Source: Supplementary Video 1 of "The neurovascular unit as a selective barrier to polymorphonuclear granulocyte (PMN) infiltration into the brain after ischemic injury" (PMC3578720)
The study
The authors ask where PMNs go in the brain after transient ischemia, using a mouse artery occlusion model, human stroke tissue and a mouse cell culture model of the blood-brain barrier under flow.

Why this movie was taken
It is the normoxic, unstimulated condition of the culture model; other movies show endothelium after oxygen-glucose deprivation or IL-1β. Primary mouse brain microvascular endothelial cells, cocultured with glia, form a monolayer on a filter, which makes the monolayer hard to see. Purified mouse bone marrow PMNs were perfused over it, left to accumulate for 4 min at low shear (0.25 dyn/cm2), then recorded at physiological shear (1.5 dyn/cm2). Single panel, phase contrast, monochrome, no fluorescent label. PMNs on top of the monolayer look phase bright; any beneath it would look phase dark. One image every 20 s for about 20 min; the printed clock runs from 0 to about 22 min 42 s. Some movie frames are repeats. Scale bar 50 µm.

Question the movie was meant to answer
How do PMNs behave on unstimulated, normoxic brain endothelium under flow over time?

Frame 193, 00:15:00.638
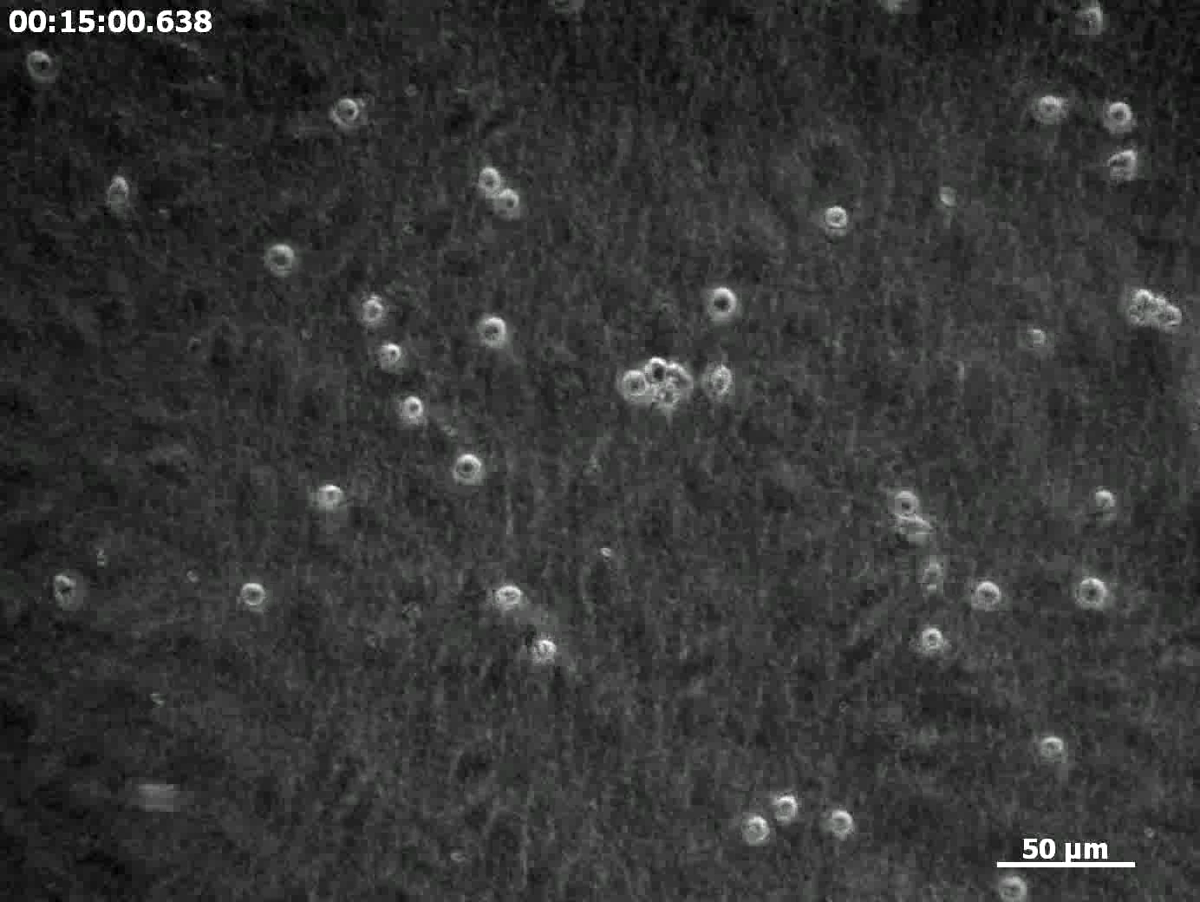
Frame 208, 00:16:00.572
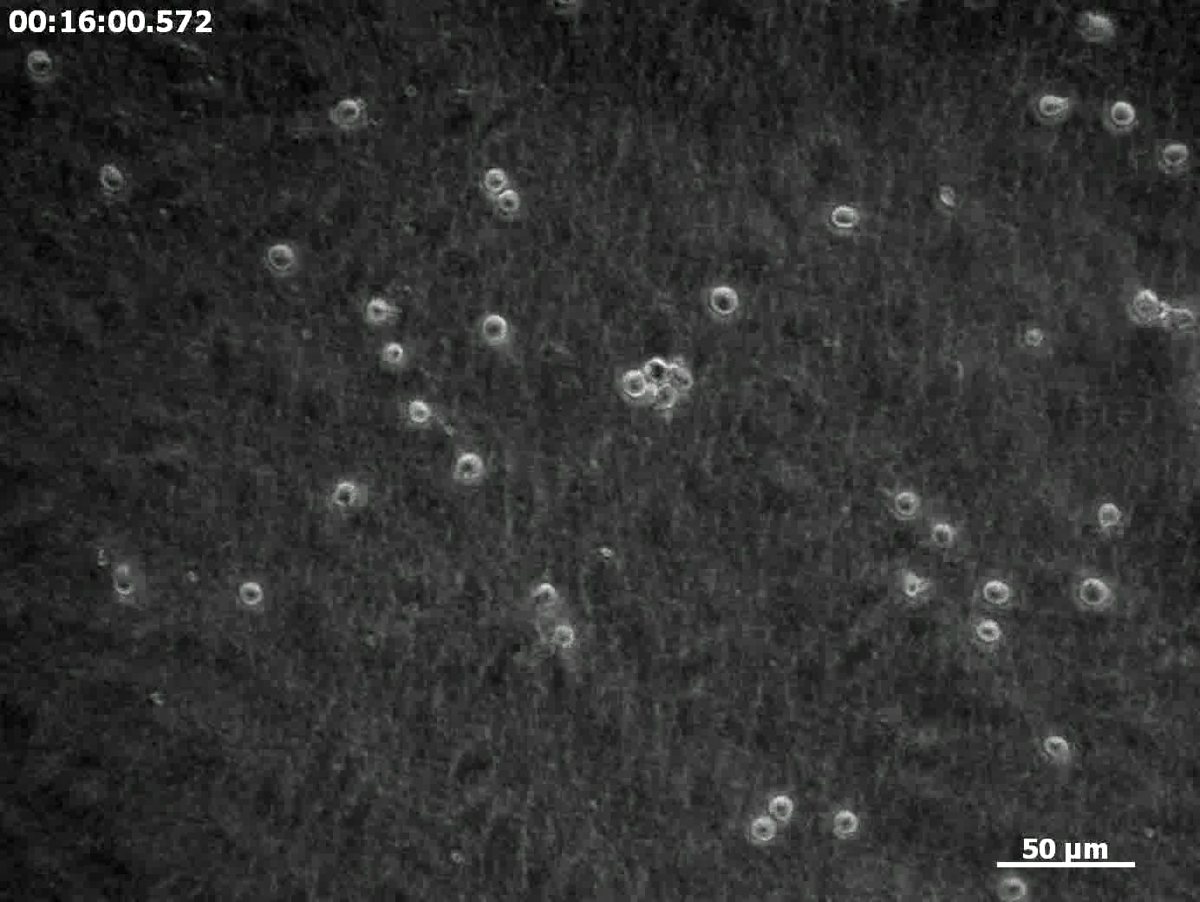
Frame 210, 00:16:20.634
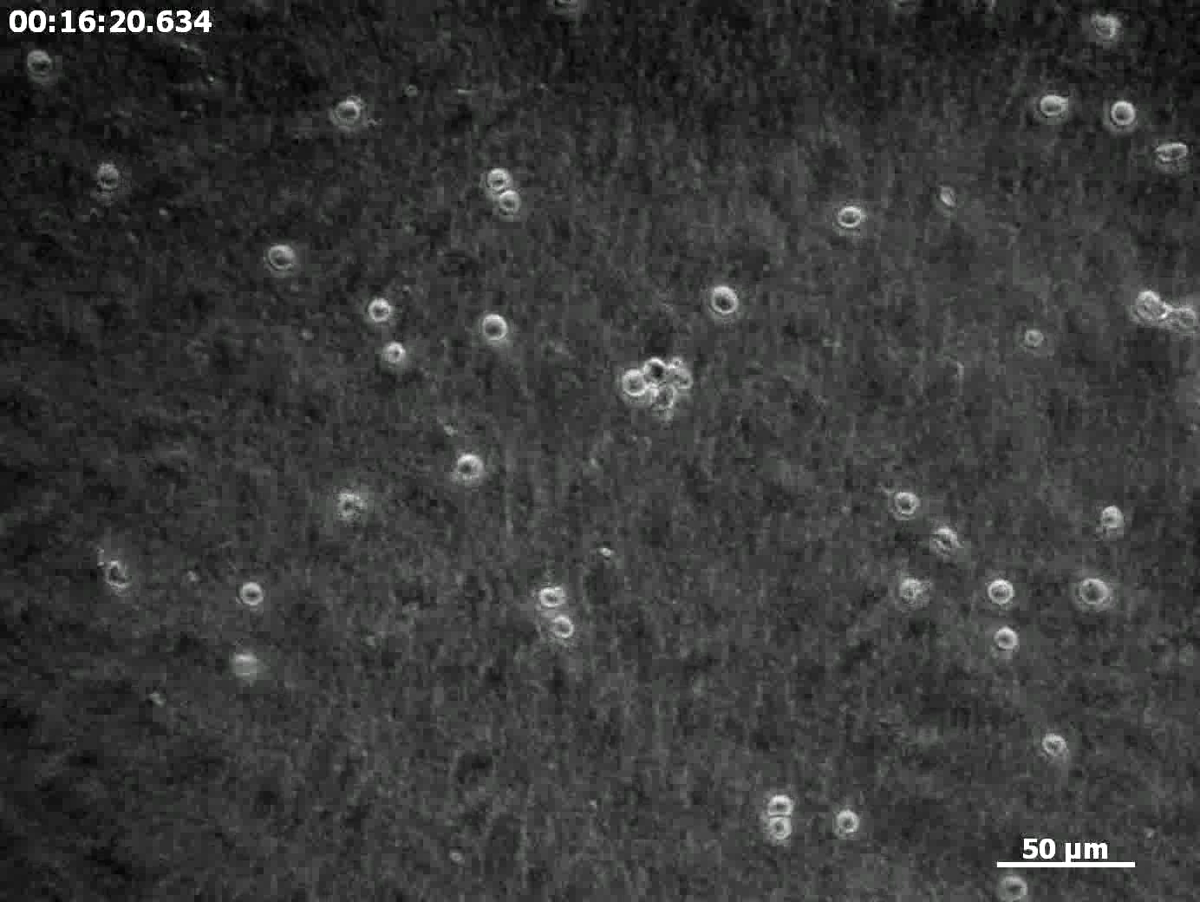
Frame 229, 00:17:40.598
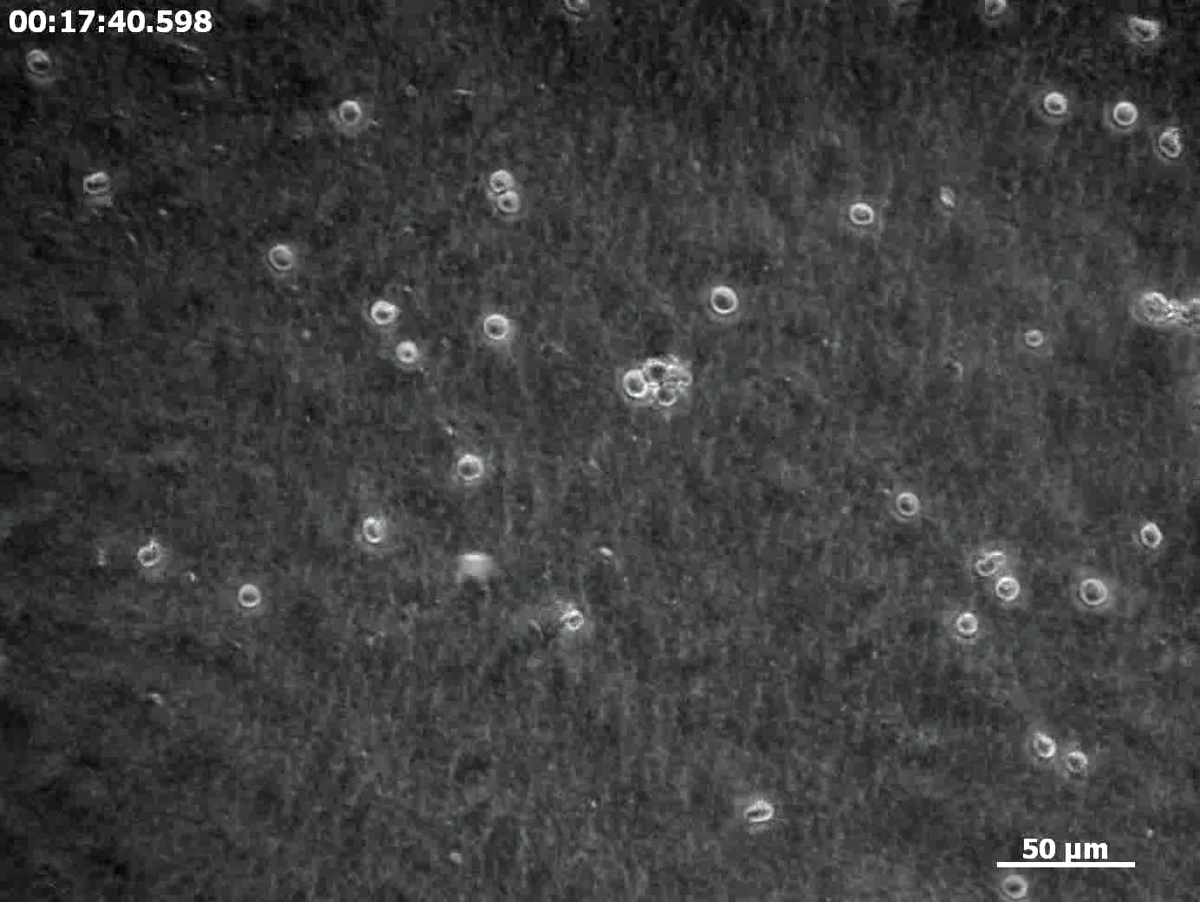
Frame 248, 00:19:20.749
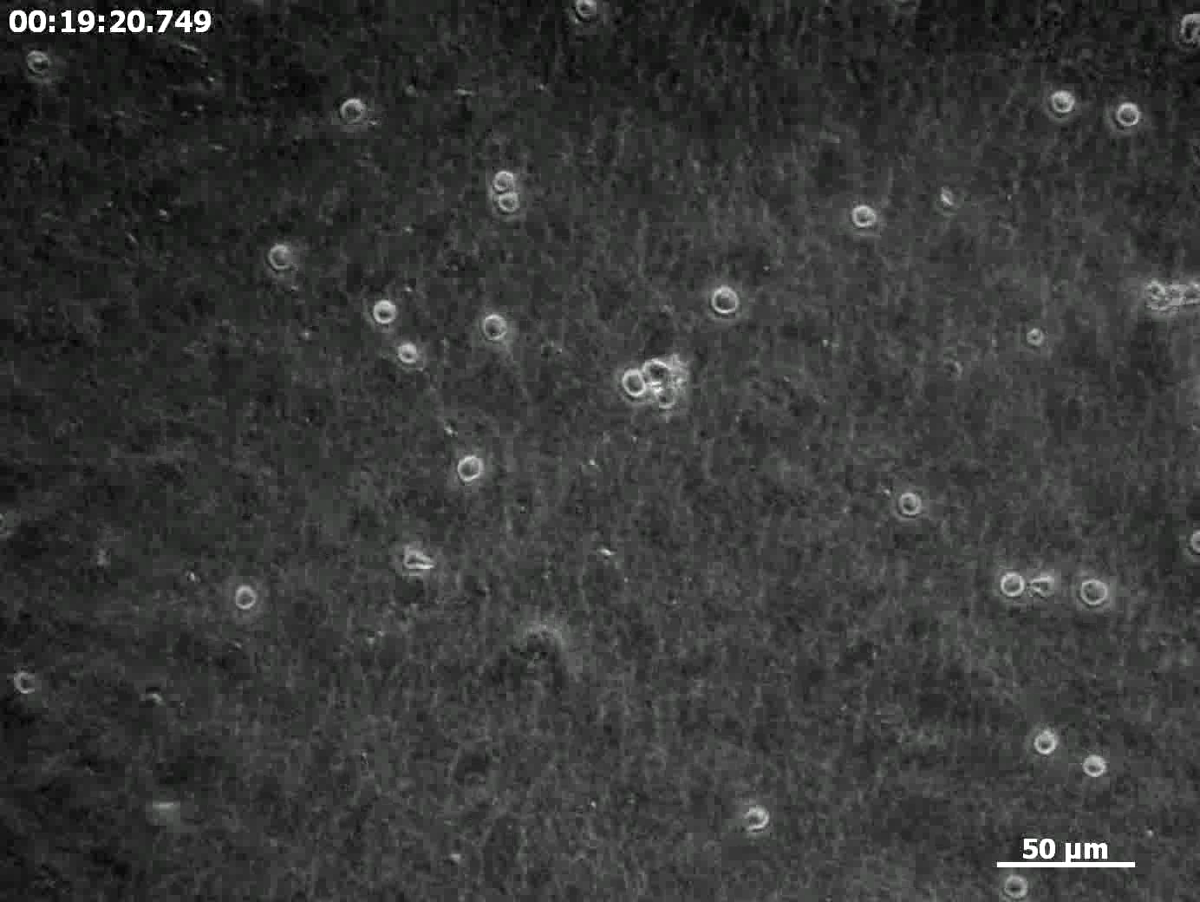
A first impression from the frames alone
A second neutrophil shrinks and vanishes within about 1-2 µm of the first: a possible exit hotspot on resting endothelium. Seen: a full bright ring at 16:20 shrinks by more than half without moving at 16:40 and is gone by 17:00, followed by haze and a dark streak beside its partner. It is about 4 min after the first event and at nearly the same spot, while no other site in the field shows this sequence. Known: transmigration hotspots are described in inflamed vessels (PMC10503216, cited in the notes). Inference: the site may be a weak junction, a ligand-rich patch, a defect in the culture, or an opening left by the first cell.

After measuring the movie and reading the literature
Two neutrophils vanish at one resting-endothelium spot
On unstimulated brain endothelium, where most neutrophils let go and wash away, one neutrophil slipped under the cell layer and about four minutes later another shrank and disappeared about 1 µm from that point, but the second cell was never seen beneath the layer and one pair cannot show that the spot is a preferred exit.

Two tests limit this finding. The dark-body test came out against the second crossing, and whether the site is special cannot be tested with one pair and no junction or ICAM-1 image.

What is seen: on resting brain endothelium most neutrophils arrest, crawl and are swept off. Cell A instead shrank in place (423 to 227 px), vanished, and was replaced at once by a phase-dark body that moved away. About four minutes later cell B, until then 17-20 µm off, jumped to the spot, shrank from 497 to 140 px and vanished 1.3 µm from A's last position. The 294 frames hold 69 real images, so repeats are excluded, and B's neighbour stays sharp, so focus is too. Of 86 scored track ends only A and B truly shrank; four other candidates were tracking errors.

Did they cross? The authors' arrowed crossings on IL-1β endothelium show a shrinking dot and then a dark moving body, as do further cases there and one after OGD. A fits, with 275 px of new dark area against a 95th percentile of 10 px for 79 ordinary exits. B does not: 0 px in the first minute and 0 px later, while 5 of 5 reference crossings chosen by eye were positive in one window. Half of B's window is hidden by its neighbour, and the dark streak the reader saw was present before B left. I hold A's crossing at about 92% and B's at about 58%; a detaching B that left a remnant is the main rival.

Is the spot favoured? A, B and C arrived together, so company must be allowed for. No two ordinary exits among 3160 pairs lie within 3 µm, and of 118 cells near another's exit none ended within 5 µm; for A, one of two neighbours ended within 2 µm. That makes plain company less likely, but it is one pair picked after the fact, compared with detachments. A weak junction, ligand patch, culture defect, opening left by A, or bump above A all remain untested.

The source paper's Fig. 4b already counts about 3% diapedesis in normoxia, about two cells per field; its text and movie legend describe none, and no repeat site is reported in what I read. Reuse of exit regions within 5 min is published for TNFα-treated endothelium (PMC10407253). What is left as new is one possible case without cytokine. Many fields, faster imaging and labelled junctions would decide it.

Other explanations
(1) B detached between images, leaving a remnant or tether for one interval (about 38%). For: 20 s sampling, detachment is the usual fate, no dark area follows. Against: checked detachments go abruptly from full size. (2) Focus or repeated frames (about 3%). Brightness steps at f210, f214 and f261-269, but the partner stays a sharp full ring at f216-220. (3) Coincidence because A, B and C travelled together. Along B's own 13 positions after A's exit, 1 lies within 2 µm and 3 within 5 µm (0.08 and 0.23); this includes the exit itself, so it is a weak test. The 118-pair neighbour null speaks against mere company. (4) A culture or filter defect, or the opening left by A: compatible, not separable because the filter hides the monolayer. (5) A beneath the layer makes a bump or signal that catches B: compatible with B's sudden 13 µm jump, untested. (6) C rather than B crossed second, 11 µm away: its dark area is above 77 of 79 exits, but there is no shrinkage; open.

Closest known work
Nearest: PMC10407253 (opened by keyword). First-wave neutrophils prime TNFα-treated HUVEC; 'in many cases' a second neutrophil adheres and transmigrates near the same endothelial cell within 5 min, and second-wave cells lie nearer the first than random spots. Same: order and interval. Differs: inflamed human endothelium, cell-scale not about 1 µm. Left as new: a single possible case without cytokine, on mouse brain endothelium. PMC9827561 (opened): hotspots set by uneven ICAM-1; ICAM-1-rescued cells without TNFα held no neutrophils. PMC8437435 (opened): junctional protrusions as exits, inflamed. PMC10503216 (opened): ICAM-2, present on non-inflamed cells, helps find hotspots. PMC8121105 (abstract only): T cells and tricellular junctions in the pMBMEC model.

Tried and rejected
Against my reading: B shows no new dark area in either window. The dark streak precedes B's exit. Total dark area in the site box rose after A (1102 to 1472 px) but not after B, and drifts with focus. Late-minus-early dark spots near the site (-7.9 and -8.1 sd) are matched by -8.3 sd at the dim left edge, so they do not prove two cells. A's own dark area fades to 0 at 80-240 s as it moves or is masked. Rejected methods: first detector, about 280 spots per image; dark residual alone, which ranked plain detachments high; automatic pairing of crossings in Videos 2 and 3, mostly tracker hand-offs. The reference crossings in a check were chosen by eye because a dark body was visible, so that test favours them. My earlier statement that a path-based null leaves the coincidence ordinary was too strong; the wider neighbour null is stricter on coincidence.

